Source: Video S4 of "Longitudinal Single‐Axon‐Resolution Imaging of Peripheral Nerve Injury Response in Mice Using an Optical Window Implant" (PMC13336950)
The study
The authors implant a soft, transparent PDMS window in the skin over the sciatic nerve of mice and image the nerve in living, anaesthetised animals by confocal, two-photon and second-harmonic microscopy, with and without nerve injury.

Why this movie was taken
It belongs to the part on imaging the nerve's vasculature through the window. DyLight 649-conjugated tomato lectin, injected into the tail vein, binds vascular endothelial cells and also labels some blood cells. The file has no descriptive caption. By the paper's usual colours, red is probably the lectin and yellow probably YFP in axons of a Thy1-YFP mouse, but neither the colours nor the strain is stated for this movie. Single panel, 36 frames, 256 by 256 pixels; frame interval, scale, imaging depth and any injury are not given.

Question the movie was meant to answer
What can be seen over time in the lectin channel within the living nerve, and how does it compare with the other labelled structures?

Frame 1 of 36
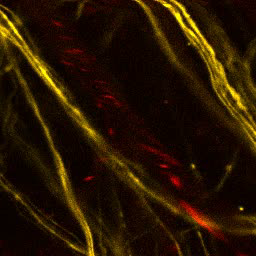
This is a living peripheral nerve with its blood supply: axons carry impulses over long distances, and nearby vessels deliver the oxygen and glucose that sustain them and their Schwann cells. The axons, probably marked by YFP, run as bundles that diverge and branch, and several fibres can be followed unbroken until they leave the focal plane. Their slight waviness is normal slack in a nerve, and the few isolated bright spots are more likely fibres crossing the plane than fragments, so I see no clear sign of degeneration.

Lectin, probably the other label, binds sugars on the endothelial surface and also tags some blood cells. Here it shows no bright wall. Instead, a faint haze, about twice the signal of the tissue beside it, fills a broad band alongside the main axon bundle, and short, slanted streaks lie within it. The band is therefore probably the lumen of a perfused vessel: the haze may be lectin in plasma or blurred cells, and the streaks labelled cells moving while the laser scans line by line. Weaker haze also leads toward the fine lower fibres and the left-hand bundles, perhaps in side branches. The brighter, longer stretch at the band's lower end could be labelled endothelium, a slow or adherent cell, or a narrower branch.

One frame cannot prove flow. The test is whether the streaks change from frame to frame while the axons, as the stationary reference, stay put.

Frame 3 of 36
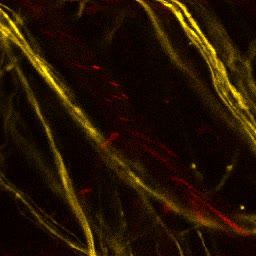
Blood is flowing through this nerve: the lectin-labelled streaks in the broad vessel are replaced by a different set in each frame, while the axons hold their position and shape. That passes the test set earlier and makes tissue motion an unlikely explanation. The bright stretch at the vessel's lower end disappears and is later replaced by thinner, longer streaks, so it was probably one or more passing cells rather than labelled endothelium or an adherent cell. Their length partly reflects movement during the scan, so it does not give cell size.

Other channels show up brightly only when a labelled cell passes, although the faint haze in the side branches stays. Two thin streaks briefly line up beside a dim axon bundle across the field, probably in a second, narrower vessel, and are gone by now. A short rod now crosses the main axon bundle at the broad vessel's edge, where the branch toward the left-hand bundles would join. Cells cannot be matched between frames, so flow direction and speed remain unknown.

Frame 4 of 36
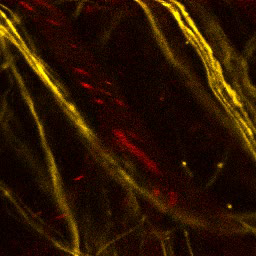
Blood keeps flowing through the nerve, and the tissue itself now moves. The axons are displaced sideways, by about 1% of the field width at one end and progressively up to about 5% at the other, as expected if the nerve shifts during a line-by-line scan, probably from breathing. Their bundles stay continuous, and faint fibres appearing near the lower edge suggest the focal plane changed slightly too. My earlier statement that the axons hold still does not apply to this interval.

Motion does not explain the lectin changes. Streaks fill more of the broad vessel, a long, thick one lies along its axis, and the rod crossing the main bundle is gone, so labelled cells have probably been replaced. A dim spot between the two large bundles does shift with neighbouring axons, so it belongs to the tissue. It lies outside the visible lumens, which leaves a capillary wall, a lectin-binding tissue cell or an autofluorescent one. Short streaks between and across the left-hand bundles suggest small vessels carrying blood there, but cells still cannot be matched to give direction or speed.

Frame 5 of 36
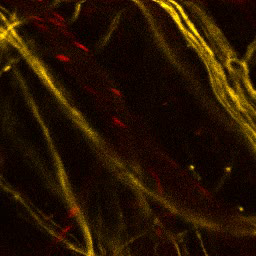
Blood keeps flowing while the nerve relaxes back toward its resting position. The lower axons, which had moved farthest, have almost returned, whereas the upper ones are still displaced, as expected if the tissue recovered during the scan. Fibres in the right-hand bundle sharpen into a small loop, so the depth still differs; this is existing anatomy coming into focus, since axons cannot grow this fast. The isolated bright spots shift together and keep their spacing, so they belong to the tissue, which supports reading them as fibres crossing the plane.

In the broad vessel, the long streak is gone and a few short ones lie farther up, with only faint ones below. Labelled cells have probably been replaced, although the depth change may hide some in the lower part. The isolated rod between the left-hand bundles is also gone, while a broader spot now overlaps one bundle and a streak lies between it and its neighbour. The pair may mark a small vessel crossing obliquely. The dim spot between the large bundles fades a little but moves back with the axons, so it still looks fixed to the tissue.

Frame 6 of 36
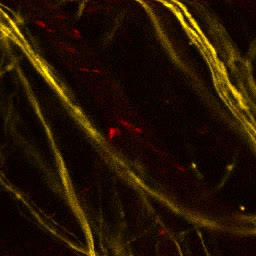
Blood flow continues in the broad vessel, where a new set of lectin-labelled streaks replaces the last one, while the nerve moves only slightly and changes depth again. The upper main bundle resolves into separate fibres and the loop in the right-hand bundle blurs. One isolated axonal spot now shows a clearer tail, further support for fibres crossing the plane.

Near the vessel's edge, beside the main bundle, a compact, hooked lectin body appears among the streaks. It could be a slower cell near the wall, perhaps a leukocyte, but one frame cannot show whether it is rolling, adherent or just passing.

The lectin pair at the left-hand bundles is gone although those axons remain visible, which favours passing cells in a small vessel. By contrast, two dim spots between the large bundles persist and keep their place among the axons, so they are fixed to the tissue. A compact mark among the fine lower fibres lies where a longer, fainter one was a frame ago, along the hazy side branch; a passing cell explains its changed shape as well as a fixed one.

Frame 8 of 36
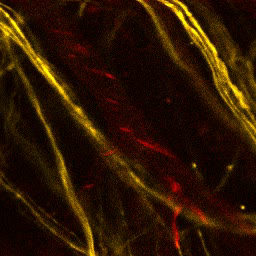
Lectin-labelled cells now trace small vessels that join the broad one. A bright line runs from the broad vessel's lower end, across the main axon bundle and into the fine fibres beyond, within the faintly hazy side branch. It was absent two frames ago and the nearby axons have barely moved, so passing cells in a narrow branch explain it better than endothelium coming into focus. Scanning may stretch it. The compact mark among the fine lower fibres vanished and others appeared closer to the main bundle, so it was probably a cell in transit.

The hooked body is gone too, which weakens firm adhesion. Streaks at its former site, across the main bundle and between the left-hand bundles follow the second hazy branch, so it may have been a cell, or several, at the junction.

The two dim spots between the large bundles do persist. Whether the branches feed or drain the broad vessel remains unknown.

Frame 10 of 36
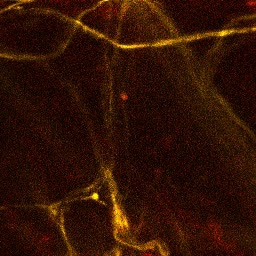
Blood kept flowing through the original vessel until the view changed. In the last frame of that field, new lectin streaks filled the broad vessel and the bright line in its lower side branch shrank to a short remnant where it meets the main axon bundle, though the axons barely moved. That strengthens the reading of cells passing through a narrow branch. The two dim spots between the large bundles stayed in place, as tissue-bound signal would.

The current frame shows another site or a very different depth, because the whole axon layout is replaced at once. It cannot be read as axon loss, remodelling or halted flow. Here the YFP-labelled structures, probably thin axons, bend, split and meet in an open mesh, perhaps near the nerve's surface. A bright swelling with fine processes could be a fibre turning through the plane, an axonal bulb or a labelled cell. Lectin shows only diffuse patches and one compact spot, with no clear vessel, so flow here is unknown.

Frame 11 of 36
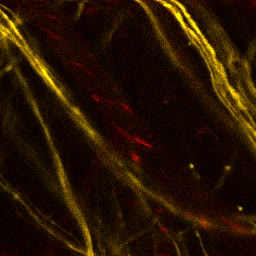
The nerve is back in the original field, with blood still flowing through it. The main axon bundle, the right-hand bundle with its loop and the three isolated axonal spots all reappear in their familiar arrangement, so the mesh in the last frame was a brief excursion to other tissue and not a lasting change. A deep breath or twitch could have shifted the nerve, but a refocus or a misplaced frame would look the same.

In the broad vessel, lectin-labelled cells again form slanted streaks, with a compact one near the wall beside the main bundle. Two short lectin marks lie among the fine lower fibres, roughly along the lower side branch, consistent with separate cells in transit there. Others overlap the main bundle farther along, where the lumen's faint haze also continues, so the vessel probably passes over or under it. The dim spots between the large bundles are back in place. The clearer one also shows weakly in the YFP channel, unlike passing cells, so it may be autofluorescent or a tissue cell rather than an arrested blood cell.

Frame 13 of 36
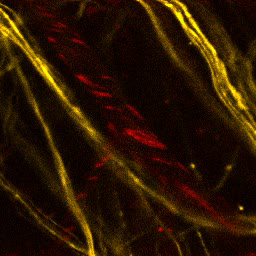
Blood carries a much fuller set of lectin-labelled cells through the broad vessel. One frame ago its middle was almost free of streaks, with a few toward the top and a compact body at the lower branch junction; now streaks line the whole lumen and cover three to four times the area. The axons barely move and the lumen's haze is unchanged, so more cells in view explain this better than a changed depth, although the loop in the right-hand bundle blurs slightly. It does not show that flow sped up.

A large, striped spindle lies mid-vessel. It is probably a slower or larger cell, perhaps a leukocyte, or several cells together, with its outline distorted by movement between scan lines.

A row of short streaks runs from the main bundle to the left-hand bundles, one at a site also marked in the previous frame, in line with the second side branch. A long streak overlaps the main bundle farther along, so what I called the broad vessel's lower end is probably not an end: the vessel seems to continue across the bundle. The dim spots between the large bundles persist.

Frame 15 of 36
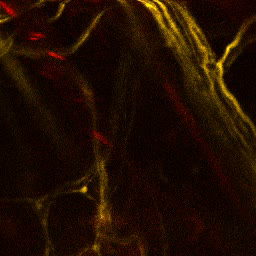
The broad vessel keeps carrying labelled cells, and then the nerve is displaced again. Within one frame its streaks thin out and the large spindle disappears while the axons barely move, so the spindle was not firmly arrested. A compact body brightens by the wall near the second side branch, where a fainter mark already lay. It may be a slower cell, or another passing the same place. The dim spot between the large bundles stays put, as tissue-bound signal would.

The current view resembles the earlier mesh with its bright swelling, but a forked bundle resembling the right-hand one remains. A return to similar tissue weakens my misplaced-frame explanation and favours recurrent shifts in position and depth, perhaps from breathing. Four sharp streaks follow a course like the broad vessel's, so blood probably flows here too. A long, dim lectin line runs beside the right-hand bundle. A brief mark lay on the same course one frame earlier, as did the two thin streaks seen near the start, so a second vessel probably accompanies that bundle. Whether the line shows wall or contents is unclear.

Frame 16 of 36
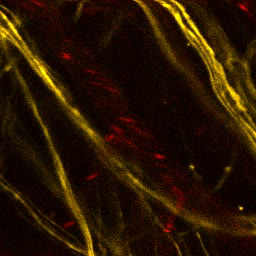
The nerve has returned to its usual position, and blood is still flowing through it. The right-hand bundle's fork, sharp one frame ago, is now displaced and blurred, as is a short fibre near the upper edge. The mesh is therefore probably a neighbouring depth of the same site, not the other tissue I suggested at frame 11.

Lectin-labelled cells again streak along the broad vessel, and both proposed side branches gain support. A curved lectin trace leaves its lower end, crosses the main bundle and reaches a compact mark among the fine fibres, close to the bright line seen earlier. One mark at the wall and two streaks beyond line up from the main bundle toward the left-hand bundles, tilted differently from those in the broad vessel, as expected for cells following another course.

The long line beside the right-hand bundle is gone, but the depth change leaves open whether it was wall or contents. Flow direction remains unknown.

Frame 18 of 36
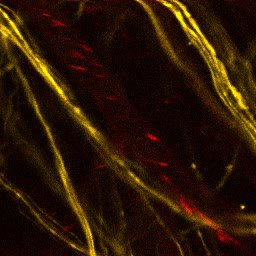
Labelled blood cells now trace the broad vessel past its supposed lower end, strengthening the idea that it continues across the main axon bundle. Several long, parallel lectin streaks fill this stretch and reach beyond the bundle, then a single bright, uneven one replaces them on a different line while the axons shift only slightly. Endothelium should not rearrange like that, so these are probably cells in the lumen, either a train of them or one stretched by the scan. They lie closer to the vessel's axis than the short, slanted streaks upstream or downstream of them, perhaps because local speed or course differs; direction is still unresolved.

The curved trace in the lower side branch has cleared, leaving briefly a small mark among the fine fibres, as expected for cells in transit. Sparse marks keep recurring along the second branch, now faint. By contrast, the dim spot between the large bundles keeps its place among the axons, so it is fixed to the tissue.

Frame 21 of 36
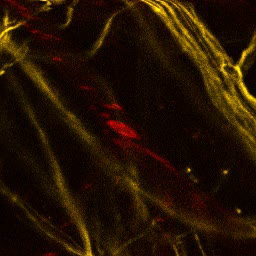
Blood keeps flowing through the broad vessel and both side branches, and the nerve then shifts depth again. Before the shift, a curved lectin trace reappears across the main bundle at the lower branch and clears by the next frame, as expected for cells in transit. Marks along the second branch now run from the vessel wall, over the main bundle, to the left-hand bundles, although no single cell can be followed along it.

A large, striped spindle appears mid-vessel, is gone one frame later, and another lies nearby now. The gap argues against one arrested cell; these recurring forms are probably larger or slower cells, such as leukocytes, or clusters stretched by the scan.

The sharp loop and fork of the mesh view, with a blurred strand of the mesh, now share the field with the blurred main bundle and the isolated axonal spots, strong support for a neighbouring depth of the same site. The upper tissue is displaced by about 5% of the field and the lower by only 1%, so the nerve is probably caught recovering during the scan. Vessel streaks stay sharp, so the lumen probably spans both depths. The dim spot between the large bundles fades but shifts with the axonal spots, so it still looks tissue-bound.

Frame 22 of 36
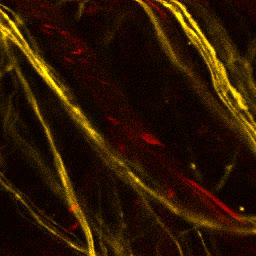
The nerve settles back to its usual depth while blood keeps flowing. The main axon bundle sharpens into separate fibres, and the mesh strand and the loop fade within this single frame, too fast for axon growth or loss.

In the broad vessel, the large spindle is gone and a smaller one lies farther toward the lower end. The long lectin streak is also replaced by one farther along, reaching the main bundle. Both differences exceed the tissue shift and would fit downstream travel, but different cells would look the same, so direction stays a guess. A faint haze fills the lumen, as before, probably lectin in plasma or out-of-focus labelled cells.

Two compact marks on and beside the left-hand bundle support the second side branch. A spot now lies just inside the lower junction, well away from the diffuse patch seen there a frame ago, so it is probably another passing cell. The dim spot between the large bundles is at its faintest but still in place. A new streak at the right-hand bundle lies on the course of the vessel thought to accompany it, so labelled cells probably pass there again.

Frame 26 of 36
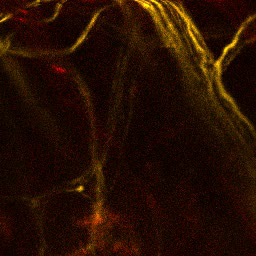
Blood keeps perfusing the broad vessel and its side branches until the nerve makes another large excursion. While the axons hold almost still, lectin-labelled cells thin out, fill the upper lumen, then thin again, so traffic here is uneven.

The second branch gains its best support yet: for one frame, four marks form a row from the vessel wall past the main bundle and beyond the left-hand one. A compact body recurs at that wall in three successive frames, at slightly different places, and may be a cell slowing at the junction or successive cells. The spot inside the lower junction is replaced within one frame by two marks farther along the lower branch, so labelled cells are passing there too. The dim spot between the large bundles stays put.

The mesh and its bright swelling then return. Such excursions came at frames 10, 15, 21 and 26, with a milder one at 4 and 5, and this near-regular spacing favours breathing over refocusing or an isolated twitch. Diffuse lectin-channel patches overlap the axons here, perhaps out-of-focus label or autofluorescent tissue; the few sharp streaks cannot show whether flow changed.

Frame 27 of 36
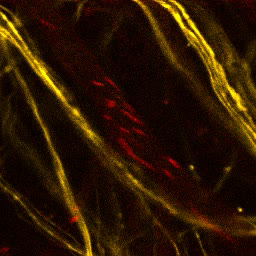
The nerve has returned to its resting position within one frame, and blood is flowing through the broad vessel. The main axon bundle, the right-hand bundle and the three isolated axonal spots are back in their usual arrangement, so the excursion left no visible lasting change. A brief displacement followed by several quiet frames fits breathing under anaesthesia, where a short inspiration is typically followed by a long pause. The milder shift at frames 4 and 5 fits this rhythm too, though without a frame interval the rate is unknown.

Lectin-labelled cells crowd the middle of the vessel, while its upper lumen holds mostly faint haze, again suggesting uneven traffic. A long, bent streak near the wall facing the main bundle could be several cells in file or one distorted by the scan. Another streak crosses the main bundle, supporting the vessel's continuation there, and marks at the left-hand bundle again fit the second branch. The dim spot between the large bundles has reappeared in place, so it remains probably tissue-bound.

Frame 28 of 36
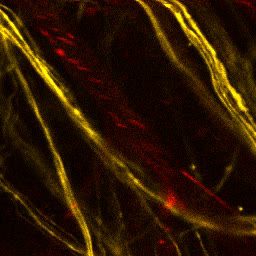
Blood keeps perfusing the broad vessel, and labelled cells again redistribute while the axons shift only slightly. The mid-vessel crowd and long, bent streak have cleared, leaving a few streaks and haze there. New streaks occupy the upper lumen, many on the side facing the main bundle. This patchiness supports uneven traffic, but does not show cells moving upstream, since the two sets cannot be matched.

At the lower junction, a broad lectin patch appears against the main bundle, with two compact marks beyond it among the fine fibres. Their alignment strengthens the lower side branch. The patch could be cells slowing or bunching at its mouth, or labelled cells slightly out of focus; one frame cannot distinguish them.

A long, thin streak now follows the vessel's opposite edge, past the isolated axonal spots. It is probably a cell or file near the wall, stretched by scanning, or a narrow parallel vessel. The dim spot between the large bundles is weaker than a frame ago but still in place, as before.

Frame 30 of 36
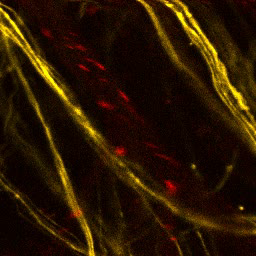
Blood enters or leaves the broad vessel through the second side branch, which now has its clearest support. For one frame, a curved lectin trace bent from a compact body inside the lumen across the main axon bundle, heading toward the left-hand bundles; it then cleared, leaving a compact mark at the wall while the axons barely moved. Such a brief trace is probably a file of cells, or one stretched by the scan, turning through the branch mouth. It does not show which way they went.

The broad patch at the lower junction also broke up within a frame, which argues against arrested cells, and a compact body now lies just inside the vessel there. Long streaks briefly crossed the main bundle and continued beyond it, again supporting the vessel's continuation. The thin streak along the opposite edge is gone, so it was probably labelled cells in transit.

The dim spot between the large bundles stays in place, unlike the marks in the vessels.

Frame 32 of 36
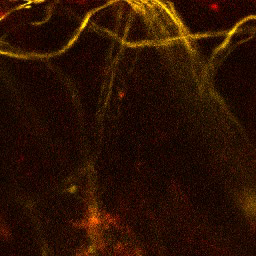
Blood keeps moving through the broad vessel until another large displacement of the nerve, probably a breath, takes the vessel out of view. Just before it, with the axons almost still, the compact bodies at the second branch's wall and inside the lower junction both vanish within one frame, so neither was firmly arrested. Long lectin streaks replace them farther along the lumen, and another lies beyond the main bundle, supporting the vessel's continuation there. The dim spot between the large bundles stays in place, as tissue-bound signal would.

The curved, crossing fibres of the mesh then replace the usual bundles. Excursions at frames 10, 15, 21, 26 and now 32 come every five or six frames, strengthening the case for breathing. Unlike some earlier excursions, this one shows no clear vessel streaks, perhaps because it caught a different breath phase or depth, so flow cannot be judged. The diffuse lectin-channel patch overlapping axonal signal may be autofluorescent tissue or out-of-focus label.

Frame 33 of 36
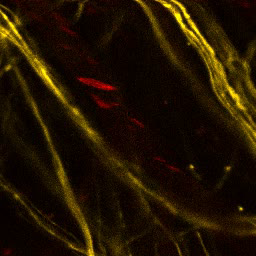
The nerve is back at its resting position within one frame, and the broad vessel again holds lectin-labelled cells, so the last excursion left no visible lasting displacement of axons or vessel. Both main bundles are continuous and the three isolated axonal spots are in their usual arrangement. Two show faint tails, further support for fibres crossing the plane. Quick, complete recovery fits a breath passively moving elastic tissue.

Labelled cells are sparse now: a large, smooth spindle and a bent one beside it lie mid-vessel, with only a few thin streaks up and down the lumen. The pair may be larger or slower cells, such as leukocytes, or clusters distorted by scanning, but one frame cannot show whether they linger. Neither side branch is clearly traced, which at this low density probably means few labelled cells are passing, not that flow has stopped. The lumen's faint haze remains although so few cells are in view.

The dim spot between the large bundles has returned with its fainter neighbour, as expected for signal fixed in the tissue.

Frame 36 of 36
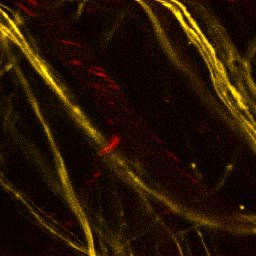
Blood is still flowing through the broad vessel and its second side branch as the movie ends. The large spindle and its bent neighbour vanish within one frame while the axons barely move, so they were not firmly arrested. Many smaller streaks then fill the lumen, and long ones cross the main bundle at its lower end, again supporting the vessel's continuation. A streak also appears briefly in the vessel accompanying the right-hand bundle.

In each of these last three frames, lectin marks lie along the second branch's course. Now a bright rod spans the main bundle at the branch mouth, steeply tilted to the lumen streaks, with fainter marks beyond it toward the left-hand bundles. This is probably a labelled cell, or several in file, passing through a narrow branch, much like the rod seen at frame 3. Whether it enters or leaves the broad vessel remains unknown.

The dim spots between the large bundles have kept their place throughout. They carry some signal in the YFP channel, which passing cells of similar brightness lack, so autofluorescent or other tissue cells are likelier than arrested blood cells. No new large excursion occurs, which fits the five-to-six-frame breathing rhythm, and the axons stay continuous.

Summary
The nerve's axons, probably YFP-labelled, run beside vessels that supply them and their Schwann cells. In every resting frame, a faint lectin haze, about twice the signal of the tissue beside it, fills a broad vessel that runs along the main axon bundle and crosses it. Weaker haze fills two side branches, one toward the fine lower fibres and one toward the left-hand bundles. Brighter streaks, probably labelled blood cells, differ between frames, first clearly by frame 3, while the axons stay continuous. Traffic is uneven: crowded at frames 13 and 27, sparse at 2, 19 and 33. Short-lived traces mark the crossing (frames 13, 17, 18, 22, 29 and 34), the lower branch (8, 16, 19, 23 and 28) and the second branch (13, 24, 29 and 36). Brief streaks beside the right-hand bundle (2, 14, 22, 24 and 34) indicate another vessel there. Displacements at frames 4 to 5, 10, 15, 21, 26 and 32, probably from breathing, bring neighbouring depths into view, and the nerve returns to its usual position each time. I saw no sign of axon degeneration, though the movie may be too short to show it. Elapsed time is unknown.

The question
The movie answers the question partly. It clearly shows a lectin pattern that is replaced from frame to frame while neighbouring axons keep their arrangement, best seen by comparing frames 1, 8, 16, 27 and 36. Blood cells moving in a lumen explain this better than tissue motion, because the streaks change even when the axons barely move (frames 13, 28 and 36). Fast flow would explain why no streak persists: red cells in mouse sural nerve vessels average 2.77 mm/s [PMC7758475]. Two dim spots between the large bundles behave differently and keep their place throughout. They lie outside the visible lumens and carry YFP-channel signal that passing cells of equal brightness lack, so they are probably autofluorescent or other tissue cells, not arrested blood cells. The movie does not give flow direction, speed or cell identity, because cells cannot be matched between frames, nor does it show whether the nerve was injured.

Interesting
First, the lumens are visible but no brighter wall outlines them, although lectin should bind endothelium. Lectin still in plasma, a focal plane through mid-lumen, blurred cells or weak wall binding could explain this. I am confident of the haze and of the missing rim, but not of the cause. Depth stacks with a CD31 antibody and a separate plasma dextran would test it.

Second, compact bodies recur at the wall near the second branch (frames 6, 14, 20, 23 to 25 and 30), and larger spindles mid-vessel (13, 19, 21, 22 and 33). They could be leukocytes slowing, but lectins can also clump red cells [PMC8584019], and scan distortion would look similar. Confidence is low. Fast imaging with CD45 and Ly6G antibodies could identify them and show whether they roll.

Third, the side branches keep their haze but show labelled cells only intermittently, which could mean uneven distribution of cells at junctions, intermittent flow or simply sparse labelling. I am confident of the branches, but not of the cause. Line scans gated to breathing would separate these, and show whether the branches feed or drain the broad vessel. Another movie of the study (Movie S5), which has a clock, shows similar brief excursions about every 3.9 s. That supports a physiological rhythm, but it is slow for breathing: mice under isoflurane took 75 to 97 breaths per minute in other work [PMC4858227]. Recorded respiration would settle whether the five-to-six-frame rhythm is breathing.

